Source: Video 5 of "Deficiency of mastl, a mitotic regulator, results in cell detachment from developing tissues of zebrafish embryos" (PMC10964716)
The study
The authors study zebrafish embryos homozygous for kt441b, a mutation in mastl, which encodes a kinase that acts in mitosis. They focus on the chordo-neural hinge (CNH), the tailbud origin of axial tissue.

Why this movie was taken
To follow individual cells over time in the tailbud of a living embryo. The file has no caption; from the text and file order it is most likely a mastl kt441b homozygote, not a sibling. Green is Kaede driven by foxa2 regulatory sequences, labelling CNH/axial cells; magenta is Histone H2A-mCherry, labelling nuclei and chromosomes in only some cells; overlap looks white. Confocal z-stacks are shown as a main view (top left) with orthogonal views to the right and below; the white crosshairs presumably mark the followed cell. The embryo sketch has an orange box, apparently the imaged region. Imaging was at about the 8 to 16-somite stage, every 3-4 min for 3-4 h. No clock or scale bar is visible in the frames seen.

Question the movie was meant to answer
What do the marked cell and its chromosomes do over time, and where is it relative to the green tissue?

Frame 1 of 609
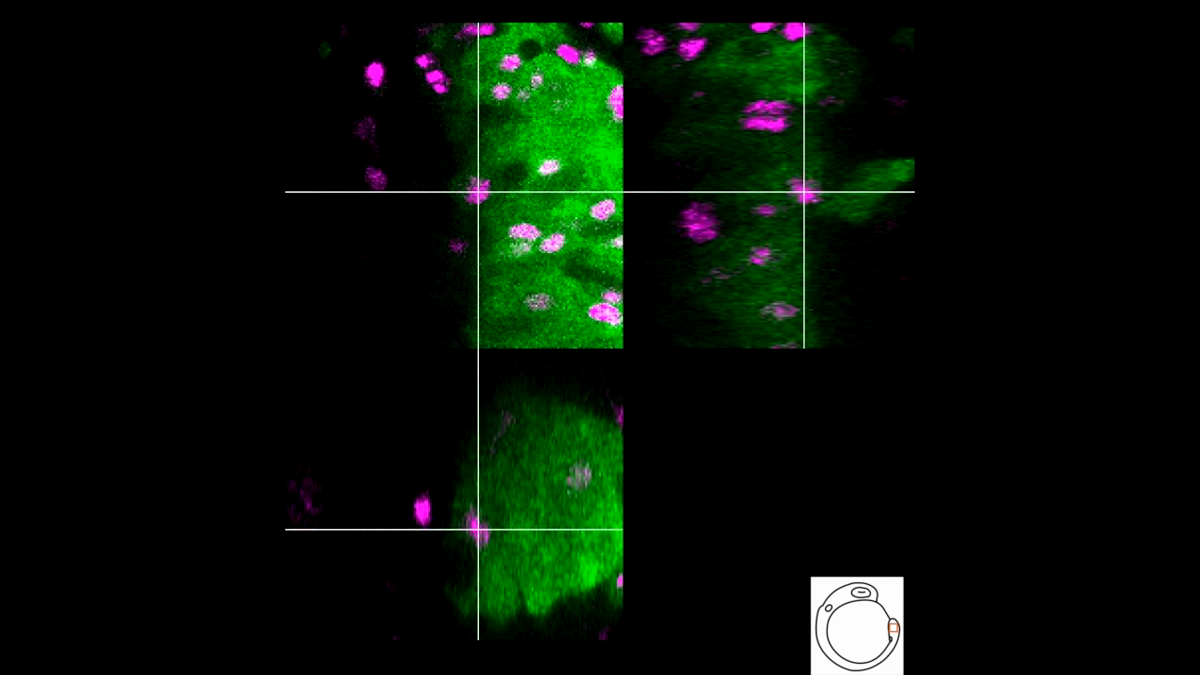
The zebrafish tailbud extends the body axis from progenitors, and the chordo-neural hinge (CNH) at its core supplies midline tissues such as notochord and floor plate. Kaede under foxa2 regulatory sequences marks this axial population, while H2A-mCherry shows chromatin in a scattered subset of cells, so unlabelled gaps between nuclei are still full of cells. In other systems, Mastl (Greatwall) phosphorylates ENSA/ARPP19, which then inhibit PP2A-B55. This protects Cdk1 substrates from dephosphorylation until anaphase, so losing Mastl can make mitotic exit premature and chromosome segregation faulty. The embryo is probably a mastl homozygote, and the film asks whether a dividing CNH cell separates its chromosomes and keeps its place in the tissue.

At the start, Kaede-positive cells form a continuous mass, many with compact, smooth oval nuclei typical of interphase. The followed cell sits at the lateral border of this mass, and the orthogonal views also place its chromatin at the edge, where Kaede is weak, so its axial identity is uncertain. Its chromatin looks ragged rather than smoothly oval, perhaps because it is condensing for mitosis, although one noisy frame cannot settle this. Elsewhere in the side view, two parallel chromatin bars resemble separating anaphase sets, so some cells here are probably dividing.

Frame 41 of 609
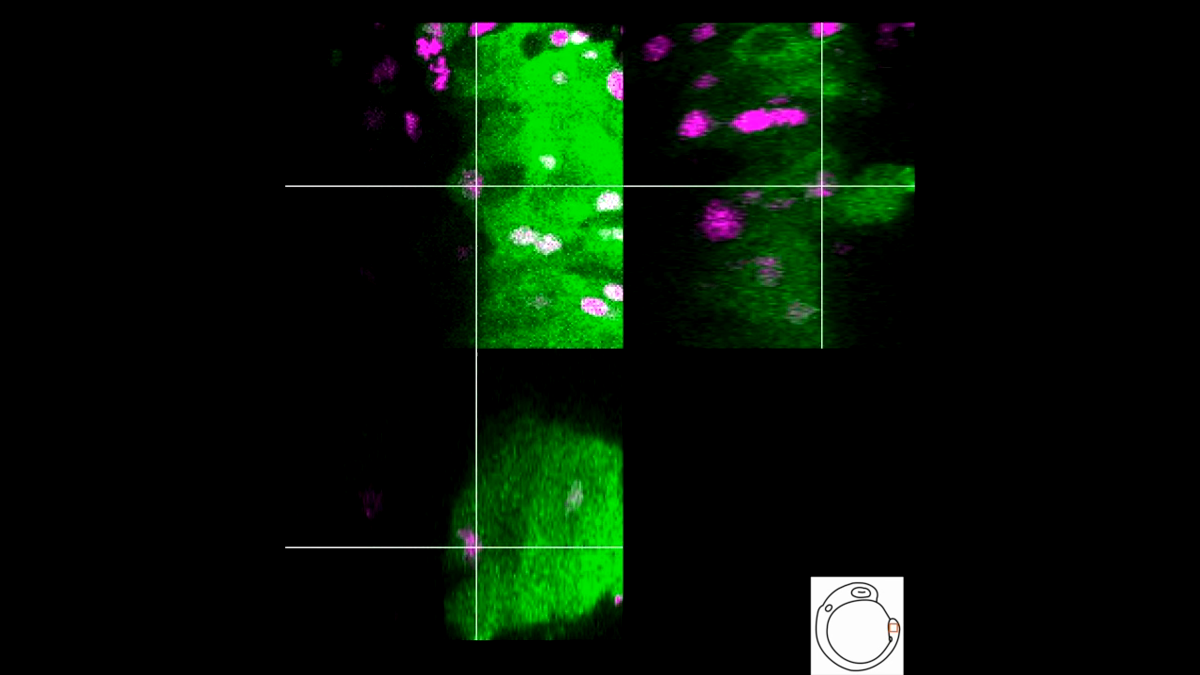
The followed cell does not divide over this interval, about 12 to 16 minutes if each image step is 3 to 4 minutes. Its chromatin stays a single uneven mass, without an unmistakable metaphase plate or two separating sets, so the cell may be in interphase or still preparing for mitosis. A slow prophase or a prolonged early mitosis remains possible, but the mutation cannot yet be said to have affected its division.

The cell holds its place at the lateral border of the axial population: the Kaede-positive mass shifts in depth together with it, which fits growth or drift of the whole tailbud rather than migration. Weak Kaede now surrounds its chromatin, making an axial identity more plausible, although the whole field's signal is also stronger.

The bars I earlier read as anaphase did not move apart at the next step, and other nuclei show similar scan striping, so that reading is now doubtful.

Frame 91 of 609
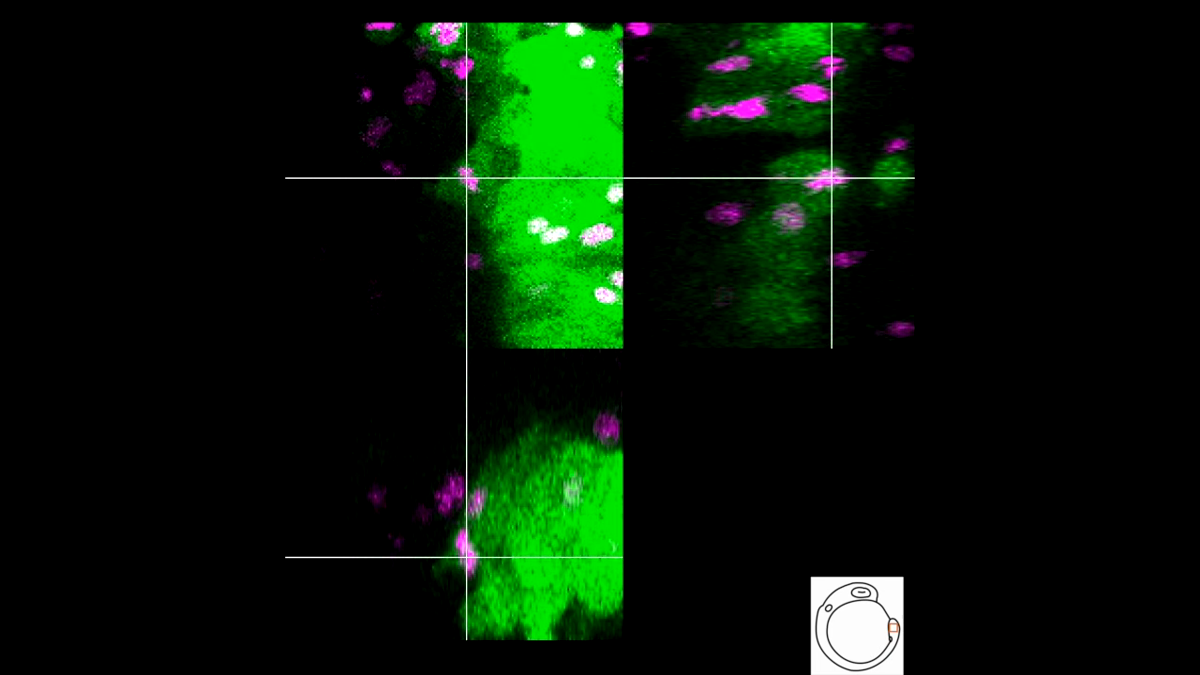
The followed cell's chromatin compacts over this interval, roughly 15 to 20 minutes, which fits progression into mitosis but does not prove it. The speckled, ragged mass narrows partway through into a brighter, elongated bar that persists to the end. It looks like a bar in all three views, as an oblique metaphase plate would; a flattened interphase nucleus squeezed at the tissue border could look the same. No second chromatin set moves away, so the cell shows neither anaphase nor division. If this is a plate, Cdk1 substrates are presumably still phosphorylated enough to hold the chromosomes condensed.

The cell now lies within a distinct, weakly Kaede-positive body in the side view, strengthening the case that it has a foxa2-axial history. It remains at the lateral edge, with dimmer tissue between it and the strongest Kaede, so it may be only loosely integrated with the axial core. Other labelled nuclei shift around it, as expected while tailbud cells rearrange or pass through these optical planes.

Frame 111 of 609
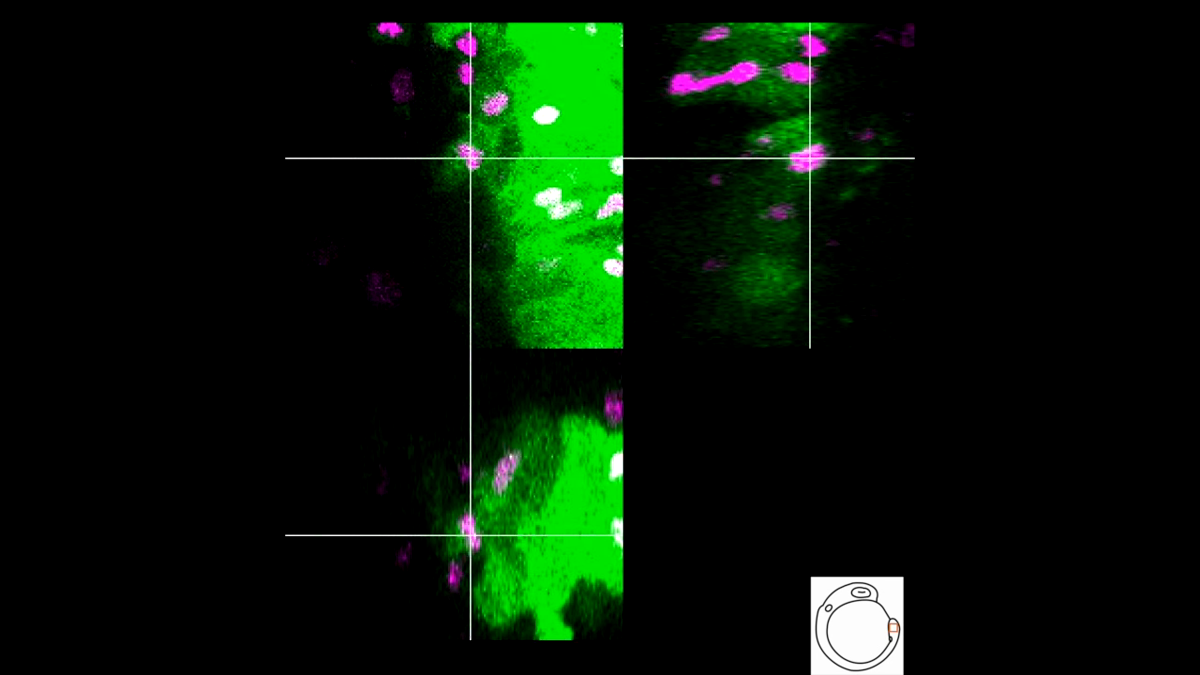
The followed cell still does not divide, but its chromatin keeps the form of a condensed plate. Over two image steps, about 6 to 8 minutes, it brightens and thickens mainly in the side view, while it remains a narrow slanted bar in the main and lower views. A disc of chromosomes seen edge-on in two planes and more face-on in the third would look like this, so a metaphase plate that turns slightly fits well. A few misaligned chromosomes would also roughen its outline, and a flattened interphase nucleus is not excluded. No matching second set separates from it.

A faint chromatin speck now lies apart from the main mass, within or beside the same weakly Kaede-positive body, and a similar speck is there at both steps. It could be a stray chromosome or fragment, as faulty mitosis might produce, or simply the edge of a neighbouring nucleus.

A nearby pair of chromatin masses becomes dumbbell-shaped with a thick connection, suggesting a chromatin bridge, though overlapping nuclei could look the same. The followed cell shifts with the surrounding tissue and stays at the lateral border, outside the strongest Kaede.

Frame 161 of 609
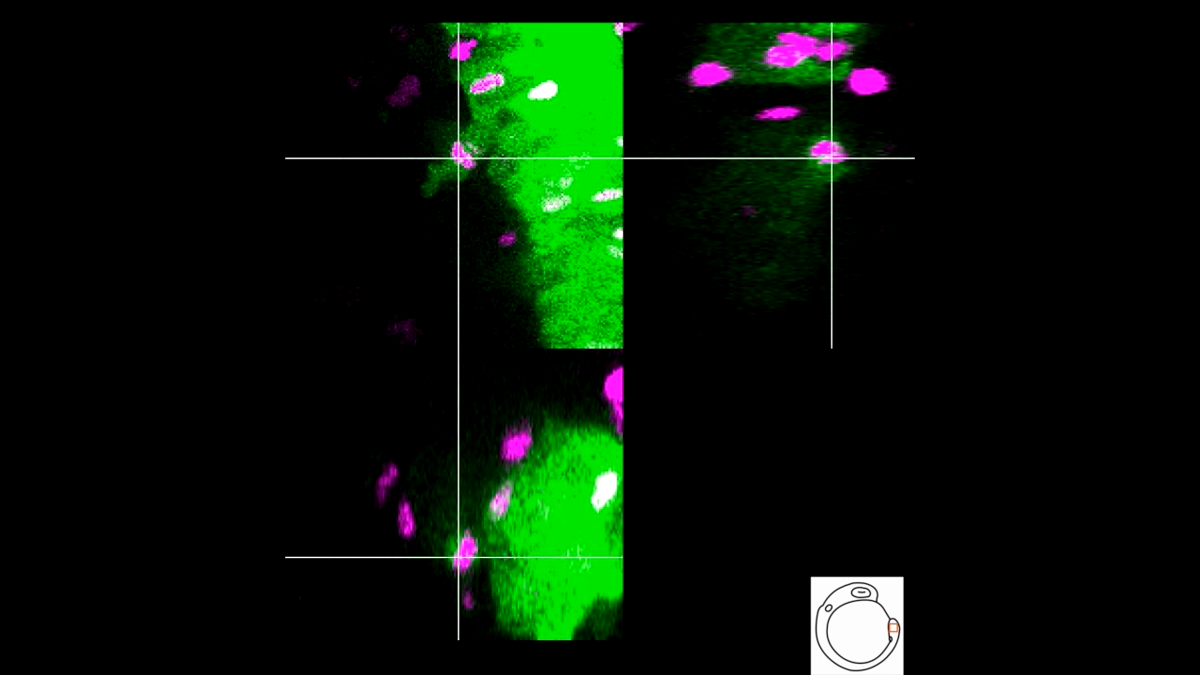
The followed cell stays undivided for another 15 to 20 minutes, and its chromatin remains a compact bar, so it is probably held in mitosis. The bar tilts and its outline roughens, yet it stays elongated in at least two of the three views at every step, as a turning chromosome plate would. The bar has now lasted about 30 to 40 minutes, whereas a whole mitosis, from nuclear-envelope breakdown to its re-formation, averages 21 minutes in wild-type zebrafish tail cells at 24 hours [PMC4527282]. Delayed anaphase would fit loss of Mastl, but a flattened nucleus is not fully excluded.

The cell also becomes distinct at the flank of the axial tissue. Kaede surrounds its chromatin as a compact body, strengthening its foxa2-lineage identity, while a dark gap separates it from the strong Kaede mass in the lower orthogonal view. By the end, a weakly labelled lobe reaches from it away from the axial core, probably as a protrusion or part of an elongating cell body.

The speck I considered a stray chromosome enlarges into a flattened nucleus outside the Kaede-labelled body, so it was probably a neighbour. The nearby dumbbell's connection disappears late, through separation or a shift of the section.

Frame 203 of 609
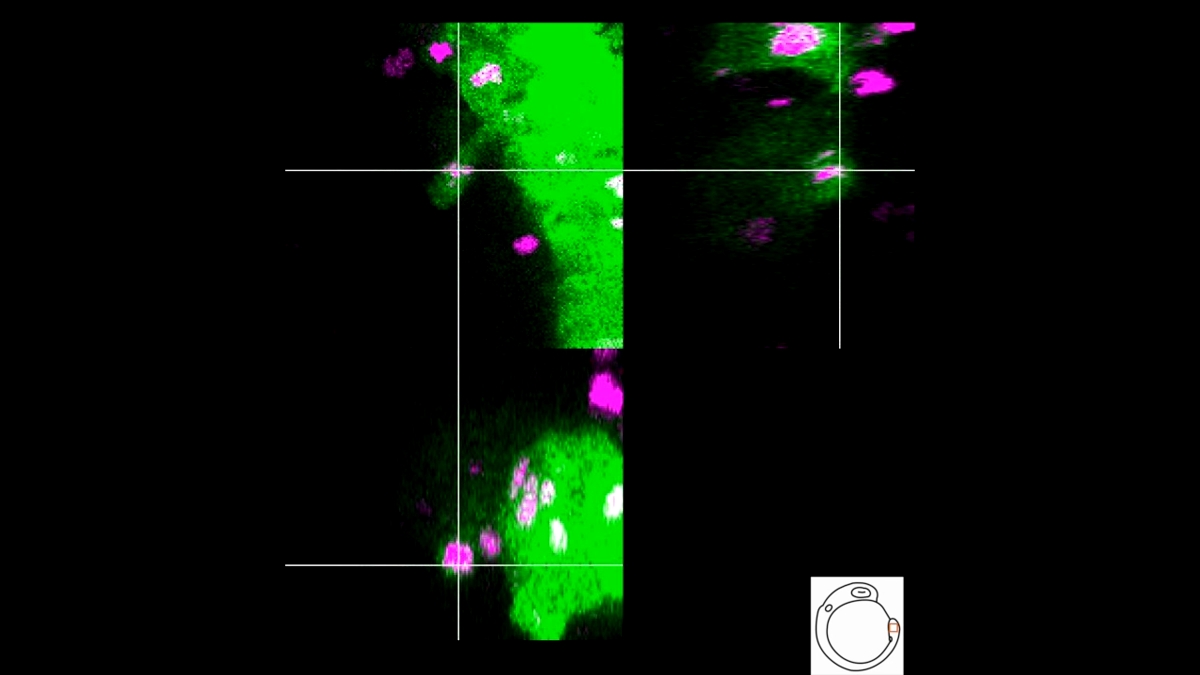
The followed cell begins to separate its chromosomes by the end of these 12 to 16 minutes. Its chromatin first broadens in the main view, then lies as a bar across the long axis of the stretched Kaede-positive body. In the last two steps, the side view shows a second, thinner bar parallel to the first, about two-thirds of a nucleus length away along that axis and inside the same Kaede-labelled body. The main mass is a bar in the main and side views but broad in the lower view, as a disc-shaped chromosome set would be. Together this fits early anaphase after a long plate-like phase. The second bar is much smaller in this section, so the sets may be unequal or one may lie partly out of plane; a neighbour's nucleus remains a less likely alternative.

A different, rounder chromatin mass comes close on the axial side in the lower view and then separates. It lies nearer the core and is probably a neighbour's nucleus, not the second set.

The lobe pointing away from the core persists and thickens, while a weak Kaede strand still reaches toward the axial tissue. The gap to the strong Kaede border widens only slightly, so the cell elongates more than it moves away.

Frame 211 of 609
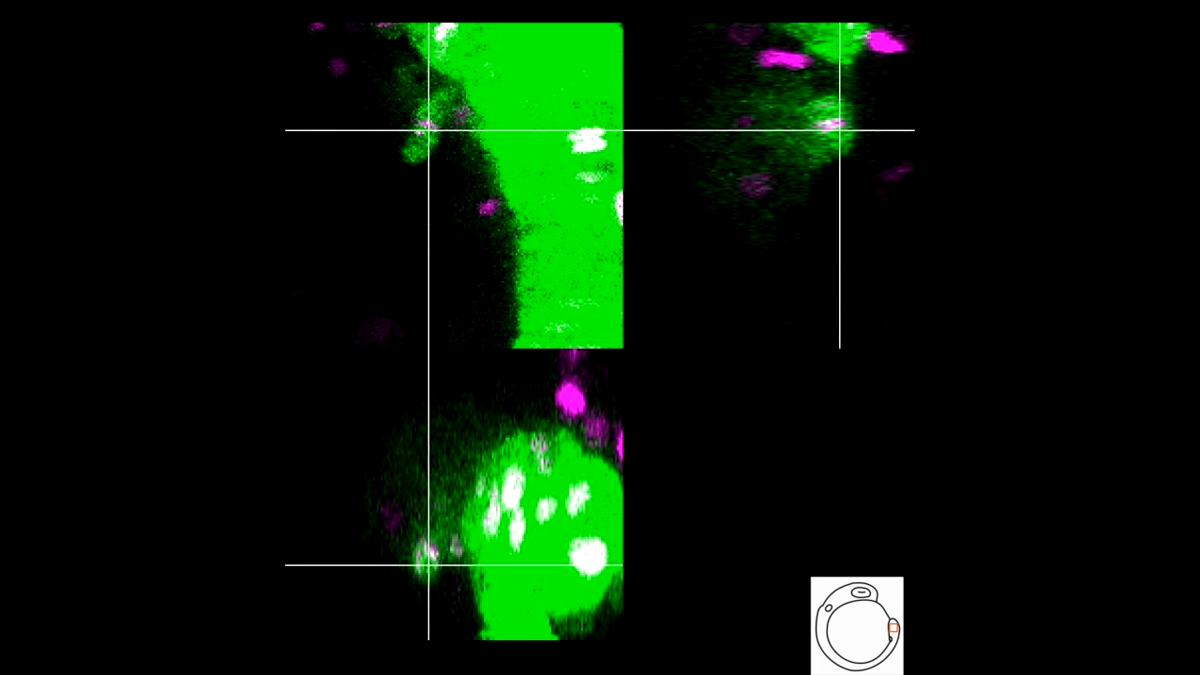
The followed cell is probably still in anaphase over this single step of about 3 to 4 minutes. In the side view the second, smaller chromatin set is dimmer but still present, at nearly the same distance from the main bar. One continuous, elongated Kaede-positive body contains both, so the cytoplasm has not yet divided. Separation is slow for anaphase, which normally takes only minutes, as might happen if chromosomes lag or stay joined; the coarse time step limits this reading.

Kaede shows cytoplasm on both sides of the chromatin: the lobe pointing away persists, and a second arm reaches toward the axial tissue, as in a cell drawn out along its division axis and perhaps still tethered. In the main view the chromatin appears as dimmer, uneven patches, because this section cuts between or across the sets; chromosomes spread along the axis would look similar. A separate dim nucleus between the cell and the core belongs to a neighbour.

The gap to the core does not widen. Kaede is brighter across the whole field, probably from changed depth or detection rather than new expression in minutes.

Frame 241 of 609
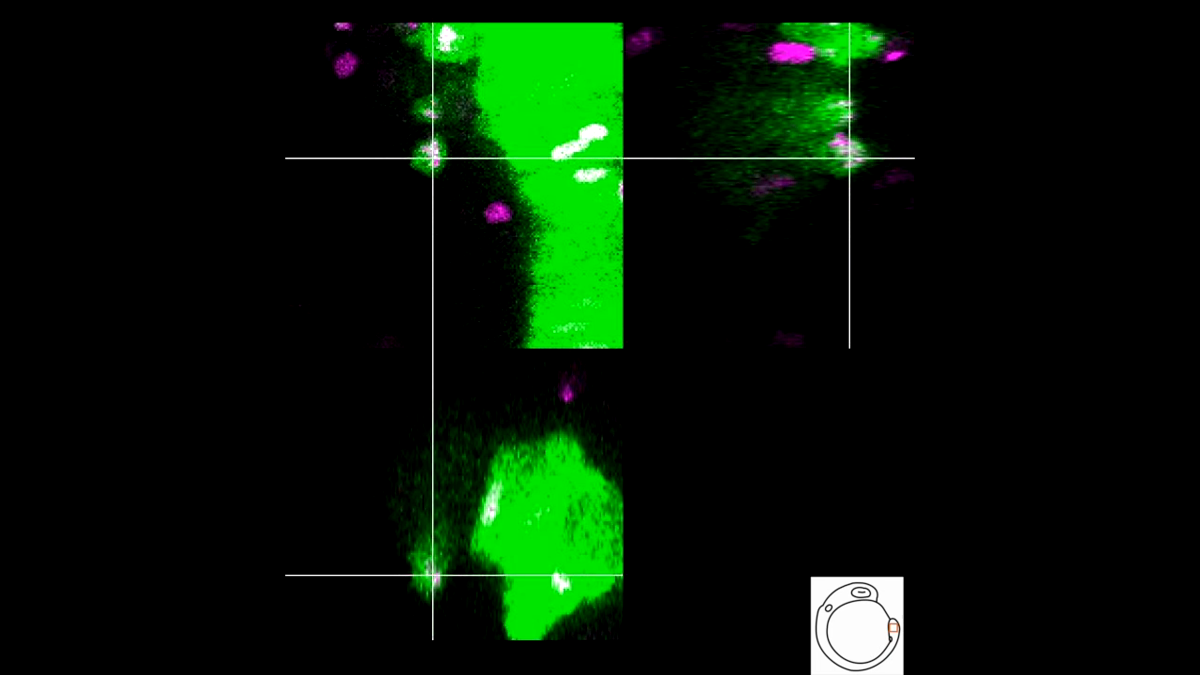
The followed cell divides over these 9 to 12 minutes. In the side view the distance between its two chromatin masses roughly doubles, the Kaede-positive body lengthens around them, and the cytoplasm then narrows and a dark gap opens in the main view, leaving two bodies that each hold chromatin. This sequence, chromosome separation along the long axis followed by cytokinesis, explains the smaller body better than apoptosis or a neighbour entering the section. A companion film of the same cell is centred on the same point until partway through this interval and then follows the smaller body instead, which supports the two being sisters.

The division looks faulty. The chromatin masses are unequal in this section, and small pieces trail between and around them, as lagging chromosomes or fragments would. Cultured Mastl-null mouse cells also go through anaphase with misaligned chromosomes and bridges, but fail to complete cytokinesis [PMC5025047]; here the cytoplasm does separate. Whether the DNA is truly shared unequally cannot be told from single planes.

The larger daughter, the one this film goes on following, rounds up. It shifts along the flank relative to a nearby Kaede-negative nucleus, and its gap from the strong Kaede mass widens by about half, so it is further isolated from the axial core.

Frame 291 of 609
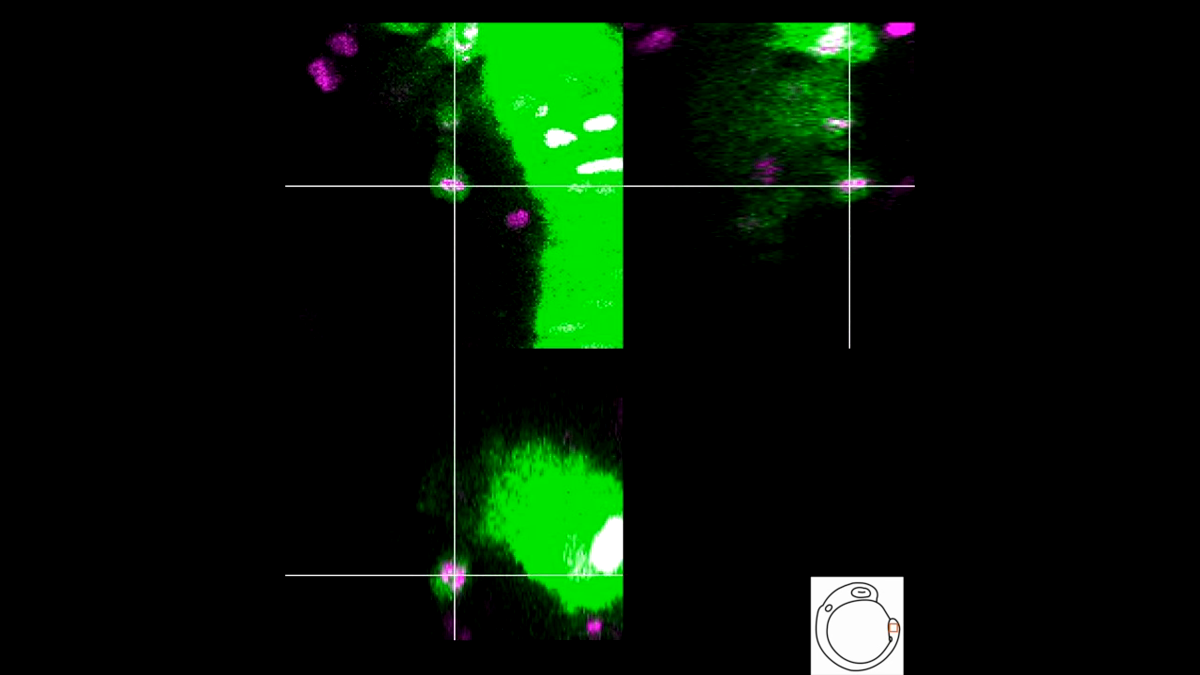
The two daughters move apart over these 15 to 20 minutes, and the followed one completes its separation. Early in the interval Kaede between them falls to background, and its trailing chromatin pieces join the main mass. Its chromatin then forms a compact bar lying across the line that links the daughters, inside a rim of Kaede-positive cytoplasm, as a telophase chromosome set would. It covers roughly half the area of the mother's chromatin in the main view, as expected after division, and has not yet opened into a smooth round nucleus. That is slow for telophase, though coarse sampling and depth blur limit how finely its state can be judged. No debris disperses, so apoptosis is not supported.

Small Kaede-labelled bulges appear briefly on different sides, probably blebs, which are common as cells leave mitosis, or short protrusions. The sister dims in the main view and ends farther away, at first with its chromatin in more than one piece in the side view, which could mean missegregated chromosomes or a lobed nucleus.

The followed daughter also moves along the flank relative to the nearby Kaede-negative nucleus, while its gap from the axial core stays about the same. It is slipping past its neighbours without rejoining the core, by its own motility or passive displacement.

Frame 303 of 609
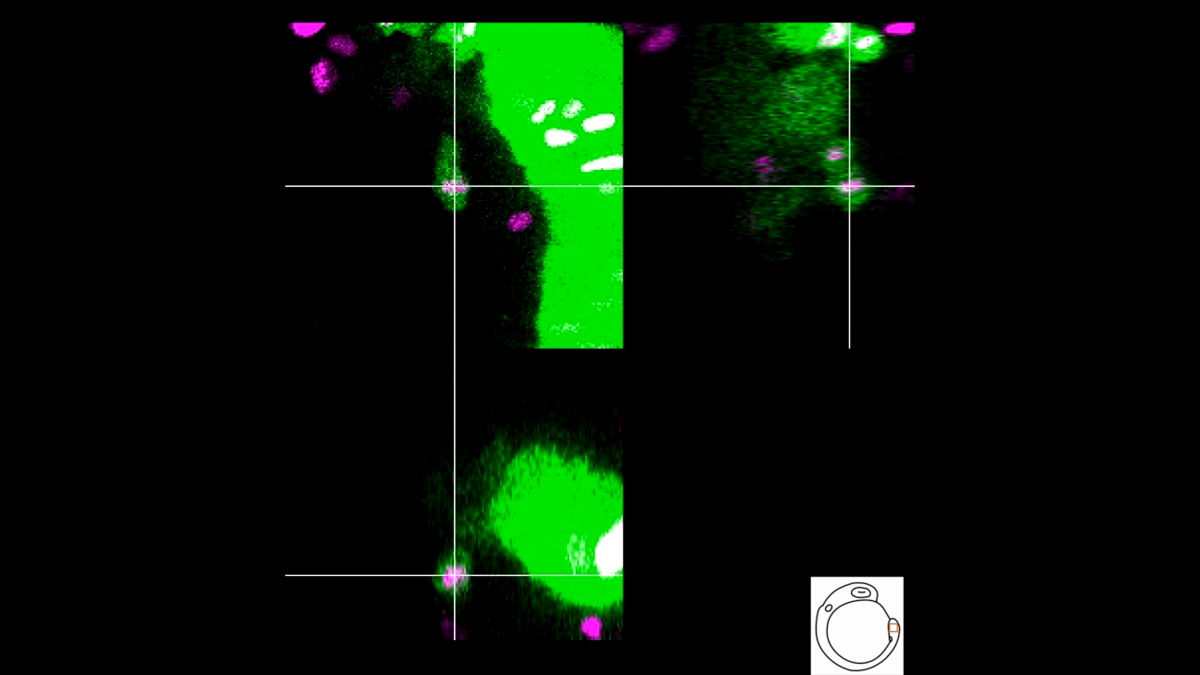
The two daughters come back together in what is probably one image step, about 3 to 4 minutes. In the side view the distance between their chromatin masses falls by about half, and Kaede-positive cytoplasm fills the gap; in the main view the followed daughter becomes elongated, with a lobe along the flank toward its sister. A remaining intercellular bridge pulling the pair together would fit, because sisters can stay linked until abscission, as would two separate cells crawling back into contact.

The followed chromatin stays a compact, uneven short bar across the line between the daughters, so it still looks like a late-mitotic set that has not reopened into an interphase nucleus. The neighbouring mass is the sister's chromatin, already separated earlier, not a newly split set. The new lobe, lying parallel to the axial border, shows an active cell rather than a shrunken corpse. The gap to the axial core barely changes, so the cell has not rejoined it.

